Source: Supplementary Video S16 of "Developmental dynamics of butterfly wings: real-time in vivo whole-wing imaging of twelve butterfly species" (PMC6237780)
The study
The authors film whole wings of living pupae of 12 butterfly species (nymphalids, lycaenids and one pierid) to compare how wing tissue and colour pattern develop. The forewing normally covers the hindwing, so within 30 min of pupation they lift the right forewing with forceps and cover the exposed wing surfaces with transparent plastic wrap. A lifted forewing often dies while the hindwing and body continue to develop.

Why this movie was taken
It follows the dorsal hindwing of one Lycaena phlaeas pupa (Lycaenidae) in the forewing-lift configuration, to see whether this family develops like the nymphalids. It is a single colour view by ordinary photography, with a reversed lens on a digital camera; there is no stain or fluorescent marker, so colours are natural. Original images were taken every 1 min, starting within 1 h after pupation. No clock or scale bar is visible in the supplied frames; the time represented by each movie frame is not stated.

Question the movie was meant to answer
How does the exposed dorsal hindwing change in appearance during pupal life, and where and in what order do its colours appear?

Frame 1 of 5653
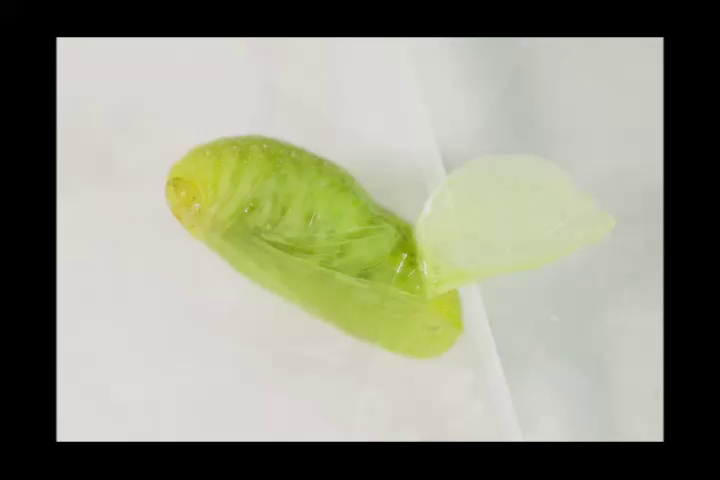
This is a newly formed Lycaena phlaeas pupa, whose wings are living bags of two epithelial sheets, dorsal and ventral, under a thin pupal cuticle. Tracheae and haemolymph enter through the wing base. In other butterflies, epithelial cells at this stage go on to produce scale and socket cells. Each scale cell later extends a flattened, chitinous projection and fills it with pigment, on a schedule set by its position and fate. The forewing normally hides the hindwing; here it has been swung out from its hinge, so the dorsal hindwing can be followed to see where and when its colours appear.

At this point, the wings show no adult pattern. The hindwing lies as a thin, translucent sheet against the flank, with the body's green showing through, probably from pigmented haemolymph and fat body. The abdomen, with its segments and mottled interior, tapers to the tip at the far end from the head. The lifted forewing is pale and nearly clear, and has no visible darkening, but its look alone cannot tell us whether it is alive. The pale, translucent cuticle fits a pupa that has barely begun to tan. Lifting may have strained the forewing's hinge and supply, so its fate may differ from the hindwing's.

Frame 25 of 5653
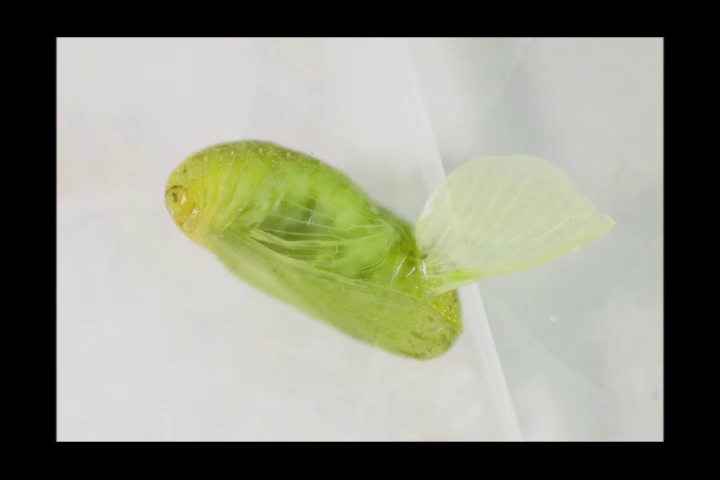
The pupa is beginning to tan its cuticle, while its exposed hindwing clears enough to reveal its supply lines. Dark specks appear over the head and thorax, which were still plain partway through the interval, and the abdominal tip and back also darken. This is probably melanin deposition and sclerotization, in which insect cuticle enzymes such as laccase oxidize catechols; it marks the pupal shell, not adult scales. The exposed hindwing stays unspeckled, probably because its normally covered surface carries a thinner, unpigmented cuticle.

Pale lines fan from the hindwing base toward its margin and keep sharpening, and similar lines emerge in the lifted forewing. They are probably tracheae within the vein spaces, becoming visible as they fill with gas or as surrounding tissue clears; some early gain may be image compression. A darker patch opens beneath the mid-hindwing, perhaps as fat body shifts away. No adult wing colour has appeared.

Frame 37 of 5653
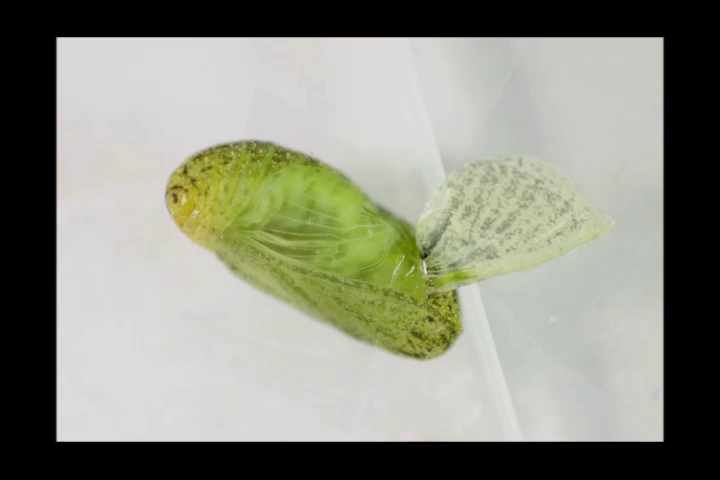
The pupa's cuticle tanning now reaches its wing cases: the lifted forewing, clear before, becomes densely speckled, and so do the appendage cases along the body's underside. Most of this appears early in the interval and then deepens, though video compression may exaggerate the abruptness. Epidermal cells probably laid down the spotted pattern in the cuticle beforehand, and oxidation of catechols to melanin is now revealing it. On the forewing, dark flecks fill the spaces between veins and leave the veins paler, so the pattern follows wing anatomy. It is pupal camouflage, not scale colour, and does not prove the forewing is still alive, since enzymes already in the cuticle could finish the reaction.

The forewing also loses its green tint, perhaps from reduced haemolymph. A black streak at its hinge may be wound melanization or pigmented folded cuticle.

The hindwing stays clear, which strengthens the idea that its normally covered cuticle is not fated to pigment. The dark patch beneath it lightens, consistent with shifting fat body.

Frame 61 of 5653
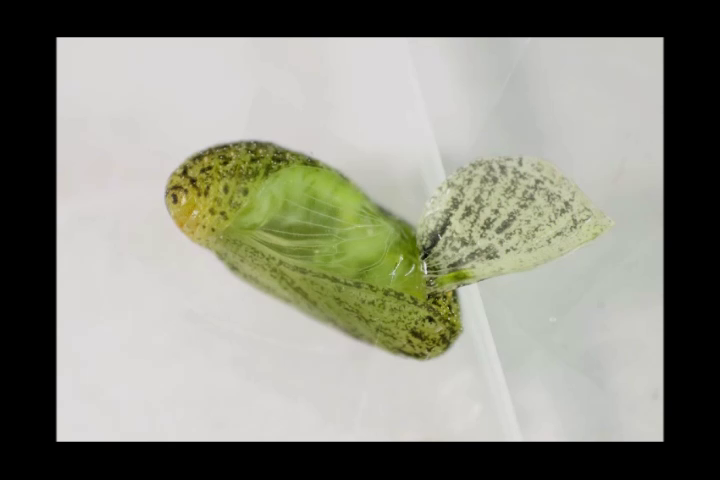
The pupa is finishing the pigmentation of its shell: existing flecks darken and sharpen in place on the forewing, appendage cases and body, with little sign of spreading. That supports a pattern already fixed in the cuticle, where local enzyme or catechol supply probably decides which patches make melanin. The abdominal flank beside the hindwing catches up, as faint smudges become discrete dark spots, roughly repeated by segment, so the same reaction runs later there than on the back.

The lifted forewing keeps darkening while its green tint retreats to a short strip at the base of its leading edge. Haemolymph is probably draining back or failing to refill the blade, though drying or an opaque cuticle could also pale it. Continued tanning still does not show that its cells are alive.

The hindwing remains unspeckled and its tracheal fan keeps the same layout, with only slight shading changes in the tissue beneath. No scale colour has appeared.

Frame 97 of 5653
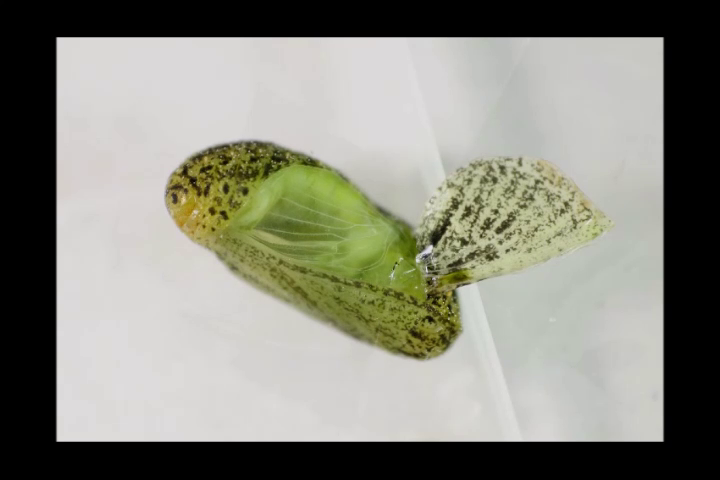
The pupa's tanning is moving into a slower, browning phase, and the first local wound response appears. Its flecks stay in place but turn from grey to dark brown, as expected while oxidized catechols continue to build melanin and crosslink cuticle proteins. A separate faint brown tint appears along the forewing's outer margin only late in the interval. It is probably local sclerotization rather than a sign of dying tissue, since another pupa of this species filmed in the same way shows a similar patch on a lifted forewing that survived and coloured. The haemolymph-coloured strip at the forewing base darkens to olive-brown, perhaps because trapped haemolymph is stagnating and melanizing; overlying cuticle could also be tanning.

A short black streak forms near the hindwing base, early in the interval, then persists. It is probably wound melanization where lifting stressed the cuticle, though a local pigment fleck is possible.

The hindwing blade remains clear, with its tracheae in the same layout. The tissue beneath becomes smoother and less mottled, suggesting that fat body or haemolymph is still settling. No scale colour has appeared.

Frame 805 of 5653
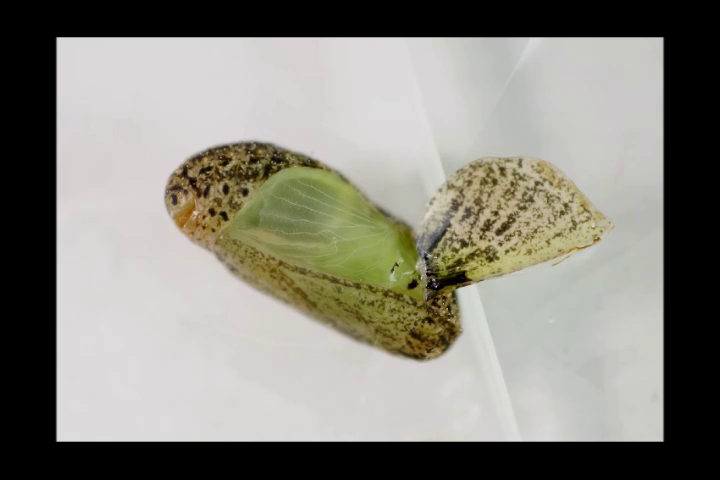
The pupa is sealing off its injured forewing while the hindwing stays intact. The haemolymph-coloured strip at the forewing base turns from olive to black, mostly in the first half of the interval, and then holds. This favours clotted, melanized haemolymph, probably made by phenoloxidase, over ordinary tanning. A dark spot beside the hindwing base also appears early and stays small, consistent with a contained wound response. The forewing's leading edge frays within the first third, so supply to the blade has probably been damaged. Its paling to cream-beige is weaker evidence, since a lifted forewing of this species that survived in another filmed pupa pales in the same way.

The body cuticle shifts from green to brown between its fixed flecks as sclerotization matures, hiding the green tissue beneath.

In the hindwing, the bright green border draws back from the outer margin between about frames 250 and 450, and a faint pale line becomes visible just inside that margin. Fat body or haemolymph has probably moved away, uncovering what may be the bordering lacuna, the channel that outlines the future wing; in another lycaenid this is present soon after pupation (PMC8320941). The blade then becomes evenly milky, and the tracheae look sharper and a little wavier late on, with a kink near mid-wing. No scale colour has appeared.

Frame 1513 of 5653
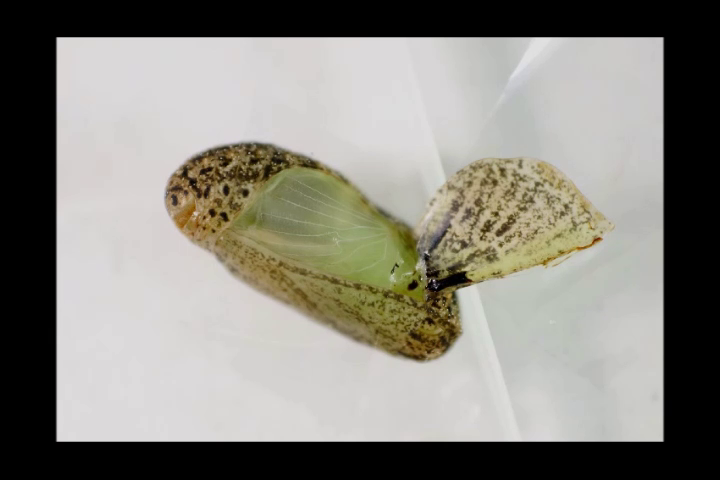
The pupa's hindwing has started to reshape its edge, while its blade stays patternless. A darker zone opens beside the fixed pale line near the outer margin, as one tissue boundary withdraws slightly toward the base up to about frame 1250. From about frame 1350 a second pale edge leaves the outermost rim and sweeps inward, almost reaching the fixed line by the end. This is probably peripheral adjustment: in the lycaenid *Zizeeria maha*, the ventral epithelium first leaves the bordering lacuna, then the dorsal epithelium detaches from the cuticle and shrinks after it (PMC8320941). Which sheet is which cannot be told here. A travelling edge makes a fixed cuticle fold unlikely, and it argues for tissue retreat rather than simple death in place.

The hindwing also twitches now and then, shifting its tracheae together while the appendage cases and forewing stay still. In other butterflies, pupal wings make slow contraction pulses at this stage (PMC3931798, PMC8320941).

The mid-blade barely changes after about frame 1000, while the base pales a little. The tracheae keep their layout, without lasting extra waviness. The melanized spots near the hindwing base stay small, supporting a contained wound, and the forewing's ragged edge browns further. No scale colour has appeared.

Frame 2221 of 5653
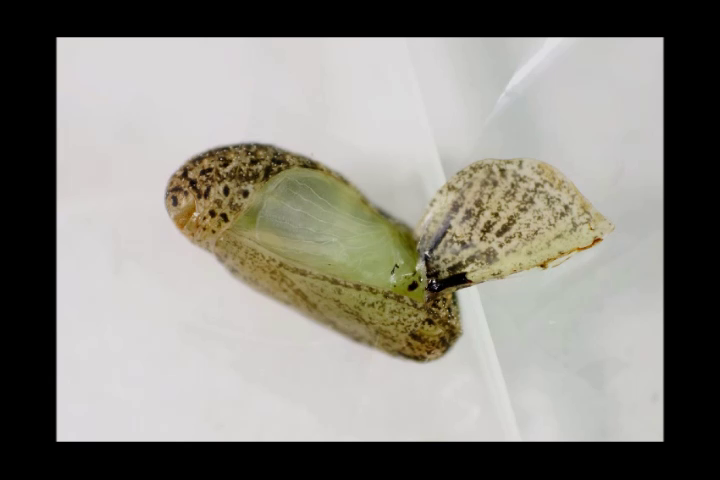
The pupa's hindwing completes its edge retreat, and its tracheae then slacken as the tissue becomes more opaque. The pale edge finishes its sweep by about frame 1650, merging with the earlier contour after a total inward journey of roughly a tenth of the wing's length. It rests there, then moves back outward by about 3% of wing length between frames 1850 and 2200 and settles as a crisp line. This is probably the dorsal and ventral epithelia shrinking to one size, joining at a common edge and expanding again, as described in *Zizeeria maha* (PMC8320941). The clear green strip left beyond is the space the wing has vacated, which favours this edge as the future adult margin.

The main tracheae are straight until about frame 1750, then turn wavy and slide away from the back. In *Z. maha*, tracheae loosen in the same way when the epithelia shrink, but there they tighten again on expansion, and these do not. The wing is probably contracting across its width too, or growing thicker at the expense of area.

Occasional twitches of the wing continue. The veil turns whiter, most clearly in mid-blade by the end, and hides the fine basal tracheae. Unpigmented scale outgrowths or a thicker epithelium could explain this, but single scales are not resolved. The melanized wounds hold, the forewing shows no renewed development, and no scale colour has appeared.

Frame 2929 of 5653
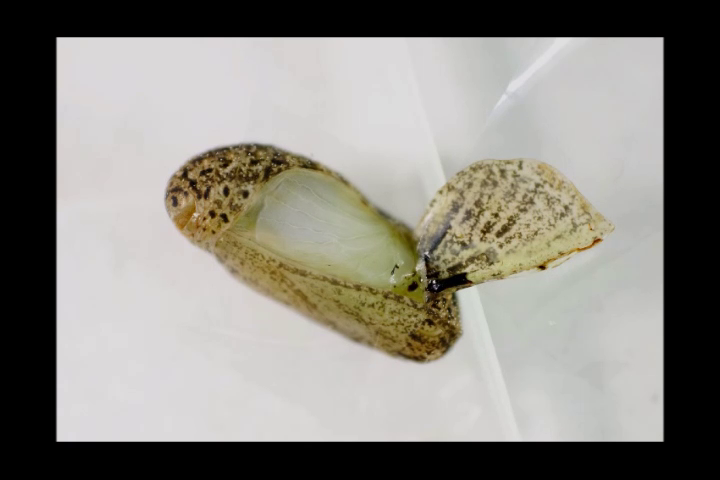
The pupa's hindwing is probably making unpigmented scales across its blade. The milky veil becomes distinctly whiter, slowly at first and then faster near the end. The gain is strongest in the middle and outer blade and reaches toward the base, where green still shows through. In other butterflies, wings whiten before colour arrives, as scale cells lengthen (PMC8320941). A thickening epithelium or less green haemolymph beneath could add to this, and single scales are not resolved.

The wing edge now stays where it settled, and the whitening stops there, while the vacated strip beyond stays green and translucent. Scale-forming tissue therefore ends at this edge, which supports it as the adult margin. The occasional twitches also cease early in the interval; in other butterflies, contraction pulses fade as the wing turns white (PMC3931798).

The main tracheae stay wavy without clearly gaining more bends, and the veil partly masks them. The wounds and forewing hold, with no sign of matching development in the forewing. No definite adult scale colour has appeared.

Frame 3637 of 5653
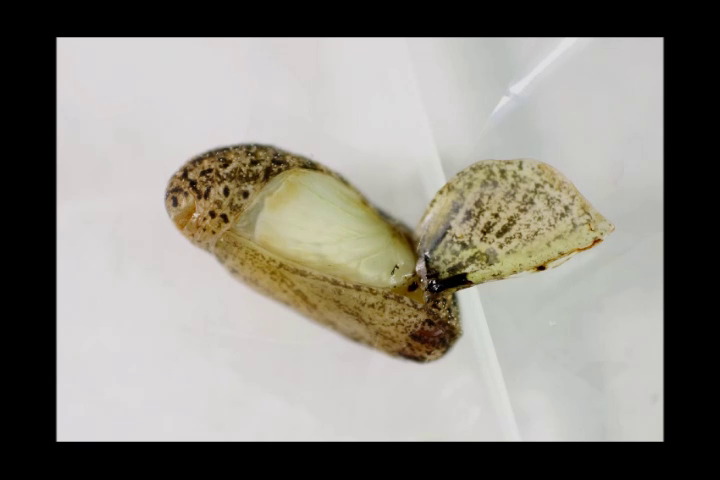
The pupa's adult tissues are now maturing together: its eye gains pigment while its hindwing becomes opaque. On the side of the head, a patch that fits the compound eye goes from tan to orange-brown about midway, then to deep red-brown. Its pigment cells are probably filling with ommochromes, which in other butterflies screen light between ommatidia.

The hindwing turns from translucent bluish white to dense cream, hiding most of the fine wavy tracheae by mid-interval while broader, vein-like relief stays near the base. Thickening, chitin-rich scales probably scatter more light, and the late yellowing could be early pigment precursors or tissue beneath.

An ochre tint deepens gradually at the outer corners of the blade, most clearly on the side next to the back. It may be the first scale colour, since adults carry an orange band near this margin, but tanned cuticle or tissue beneath could look the same. The vacated strip beyond the wing edge loses its green and turns grey-white. Less coloured haemolymph below could do this, and so could pale fringe scales growing out from the margin into the space; neither is resolved.

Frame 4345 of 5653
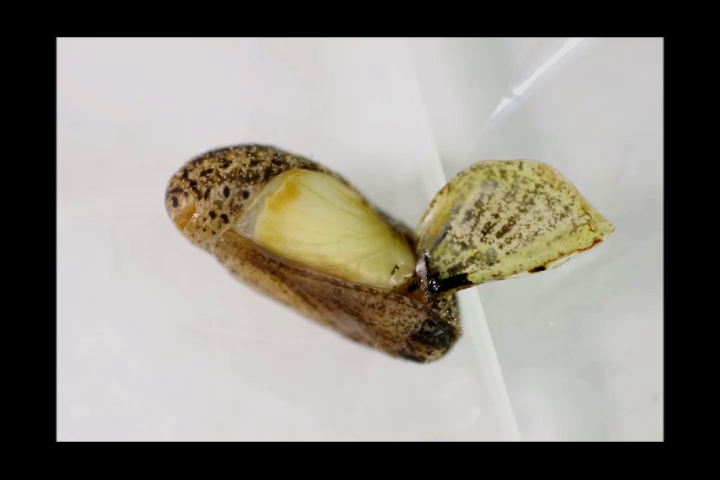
The pupa's hindwing is now starting its adult colour, with orange before any dark scale pigment. The ochre patch near its outer corner, on the side next to the back, deepens gradually and then turns distinctly orange in the last part of the interval, while a fainter tint extends along the outer margin. This matches the adult's submarginal orange band, so scale pigment is now likelier than tanned cuticle. These scale cells are probably switching on pigment synthesis earlier than those elsewhere; in nymphalids, red and orange pigments likewise appear before melanin (PMC4815134). The rest of the blade yellows steadily from cream, perhaps from pigment precursors or underlying tissue, while the strip beyond the margin stays colourless.

The eye darkens from red-brown to near-black, probably as screening pigment accumulates. Along the pupa's underside, the leg and antenna cases turn brown-grey and the area beyond them ochre-brown. That outer area is probably the opposite, unlifted forewing, colouring beneath its cuticle in step with this hindwing.

The lifted forewing yellows without forming a pattern, including a golden strip along its inner edge near the base. Chemical change or fluid in damaged tissue is likelier than renewed development of the blade, though a little tissue next to the hinge could still be alive.

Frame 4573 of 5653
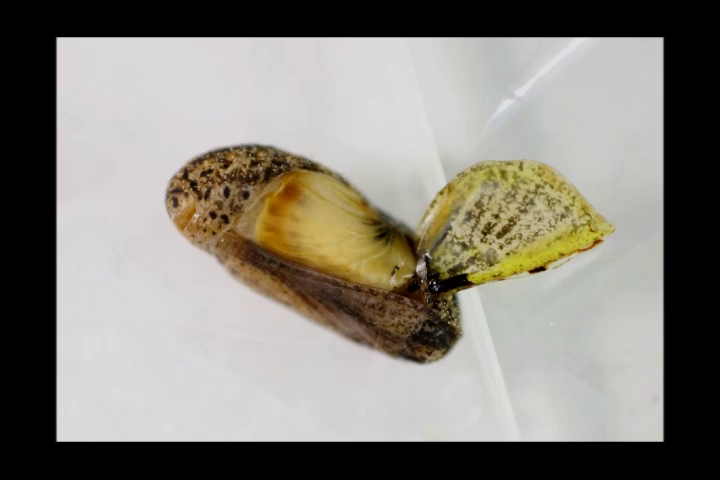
The hindwing now starts its dark scale pigment while its orange band is still filling in, so orange clearly comes first. The submarginal band deepens from the corner next to the back and extends along the outer margin, as more scale cells there probably make orange pigment. Its chemistry is not shown; the ommochromes of orange nymphalid wings have been reported only from that family (PMC4815134), so this lycaenid may use another class. About midway, dark streaks appear near the wing base on the side next to the back, then blacken quickly and fan outward. They are probably melanin in scales or long hair-scales, since they spread within the wing's radiating relief; darkening body tissue beneath could contribute. By the end, faint dark spots also appear along the band's inner edge, so melanization seems to start at separate sites rather than as one sweeping front. The mid-blade remains yellow-buff, probably awaiting its dark pigment.

The lifted forewing turns bright yellow along its leading edge without forming a pattern. Fluid may be entering or pooling there, so my earlier idea that its supply was cut may be too strong.

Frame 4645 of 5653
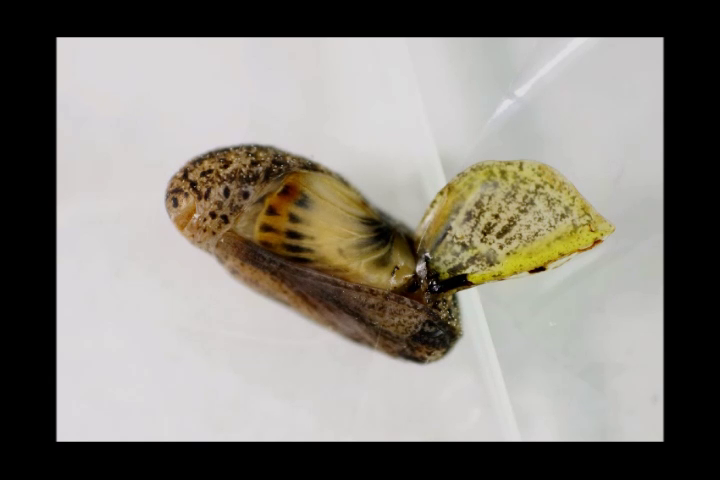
The hindwing is now laying down melanin in a pattern repeated between its veins, and this frames the orange band. A row of dark spots emerges within the band near the outer margin, while the faint row along its inner edge strengthens almost in step. Both become distinct by about a third of the interval, then mainly blacken. Paler gaps along the veins separate the spots, so scale cells probably receive a dark or orange fate within each vein-bounded compartment before pigment appears.

The inner spots lengthen somewhat toward the base, and the basal fan spreads outward and toward the leading edge. The adult hindwing is mostly dark with an orange band, so these are probably two fronts that will fill the still-buff mid-blade, with the marginal row becoming the adult's black spots. The fixed positions and steady deepening suggest local melanin synthesis rather than pigment moving through the wing. The orange also reddens nearest the back.

The lifted forewing forms no matching pattern.

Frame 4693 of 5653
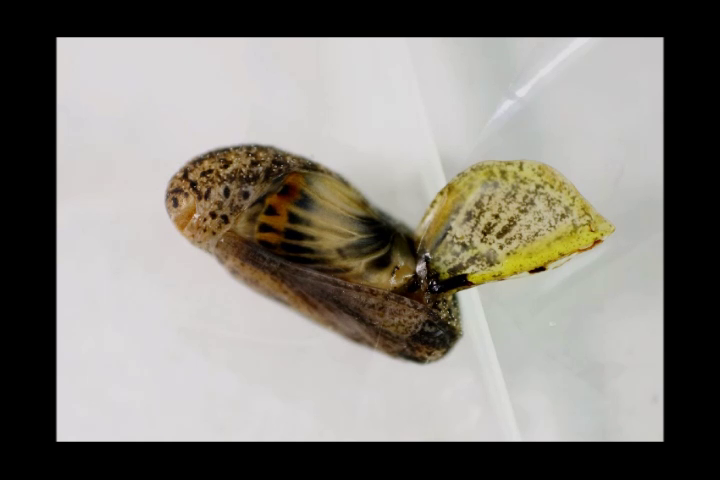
The hindwing is now closing its mid-blade from both sides with melanin, as the earlier two-front idea predicted. The inner row of spots lengthens toward the base into wedges, while the basal fan sends dark streaks outward between the veins. Both advance steadily, and the remaining buff gap narrows and greys without yet closing. The greying within the gap suggests that scale cells there are starting low-level melanin synthesis on their own schedule, so the "front" is probably a gradient of maturation rather than pigment spreading. Pale lines persist along the veins, so scales there probably melanize later than those between them.

The marginal spots blacken but stay compact, and the orange between the two rows grows richer without being overrun. This supports a scale fate fixed beforehand, with orange cells excluded from the melanin programme. Outside the wing edge, the pale vacated strip also begins to blacken, first next to the back. Fringe scales reaching beyond the margin are probably melanizing, though the darkening body surface beneath could add to it. Near the base, the leading-edge side darkens as a separate patch, adding another local starting site.

The lifted forewing shows no comparable change.

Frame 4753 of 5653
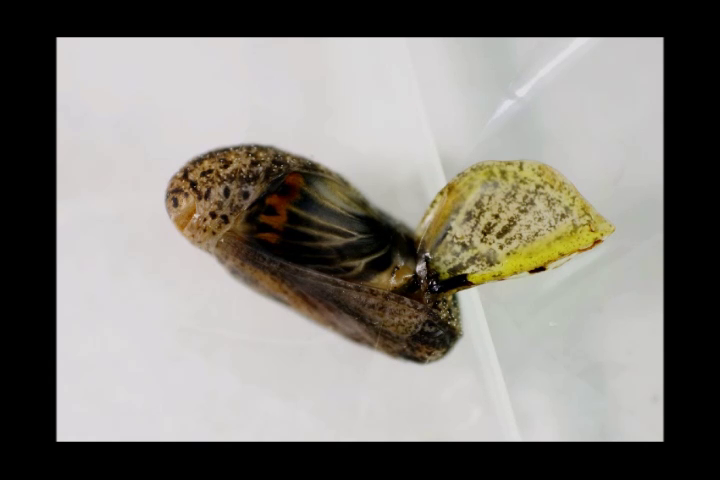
The hindwing now completes most of its mid-blade melanization, with the two dark zones meeting between the veins. The buff gap greys throughout its width before it blackens, and is largely dark by mid-interval. This supports scale cells maturing locally in a graded sequence, rather than pigment spreading from the fronts. The sector next to the back lags and is only grey-olive at the end, so timing also varies across the wing.

Pale lines along the veins persist but narrow, as expected if scales there melanize last, though vein tissue beneath could also look pale.

The orange band stays in place and deepens, but its outer edge is trimmed as the marginal spots enlarge and begin to merge with a darkening margin. The strip beyond the wing edge turns almost entirely black at the same time, probably as the fringe scales finish, so it is no longer the colourless border it was. I overstated the band's exclusion from melanin: its core holds, while cells at its edges probably had a dark fate and simply matured late, or gained melanin over lighter pigment.

The lifted forewing still forms no adult pattern. On the pupa's underside, the opposite forewing probably shows orange with darker blotches through its cuticle.

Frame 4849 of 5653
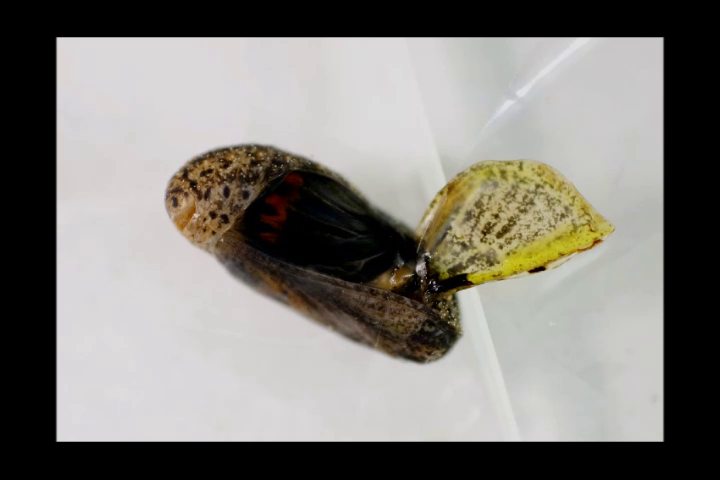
The hindwing is now finishing its dark ground colour, as the last slow regions melanize. Blackening deepens steadily between the veins, while the pale vein lines narrow and fade, their outer stretches somewhat before those near the base. This supports the idea that scales over the veins follow the same melanin programme on a later schedule; darker scales could also be covering pale vein tissue beneath. The sector next to the back, grey-olive before, turns nearly black but still trails the mid-blade, confirming a lag rather than a different fate.

The orange band keeps its place and notched outline but shifts to a deep red-orange. Its scales may be gaining more pigment, while melanin in scales beneath, perhaps on the ventral surface, could dim it too. The core's persistence amid such strong melanization supports a separate scale fate.

The lifted forewing's blade does not visibly change, so this late programme remains absent there, but the golden strip along its inner edge near the base shifts toward orange-brown. The opposite forewing, under its own cuticle, darkens around a shrinking orange streak, so the wings are probably maturing in step.

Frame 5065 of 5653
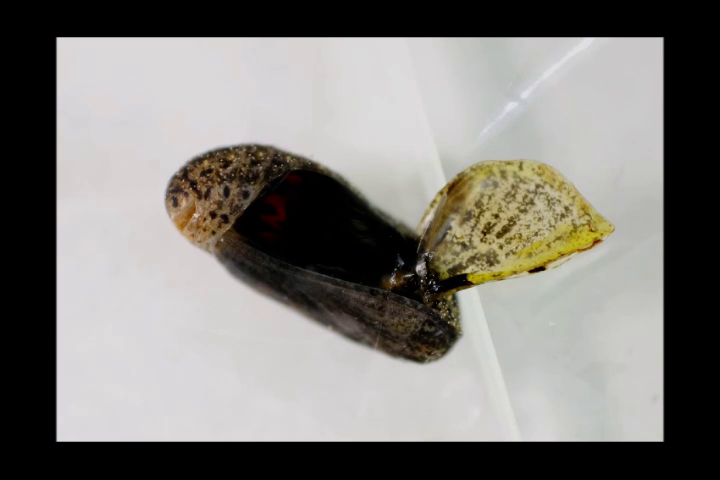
The hindwing now reaches the end of its melanin programme, as its last pale territories turn black. The vein lines disappear mostly in the first half of the interval, lasting longest near the base, and the lagging sector next to the back joins the mid-blade. Both late regions therefore end with the same dark ground colour, supporting delayed melanization rather than separate fates.

The orange band keeps its notched outline but sinks to a dim, dark red. Adults have a bright band, so orange pigment is probably not being lost; melanin in lower or ventral scales may be absorbing light that once returned through it. Fluid around the scales would also reduce scattering.

On the pupa's underside, the opposite forewing loses its visible orange and turns charcoal in the first half of the interval, and the leg and antenna cases darken with it, so adult tissues beyond this hindwing are maturing too.

The lifted forewing's yellow edge turns patchy and dulls late. A strip and patch along its inner edge near the base darken steadily from orange-brown to dark brown. Because this follows the same late schedule as the hindwing, a little tissue beside the hinge may have survived and be making pigment; slow wound melanization could look similar. The rest of the blade forms no adult pattern.

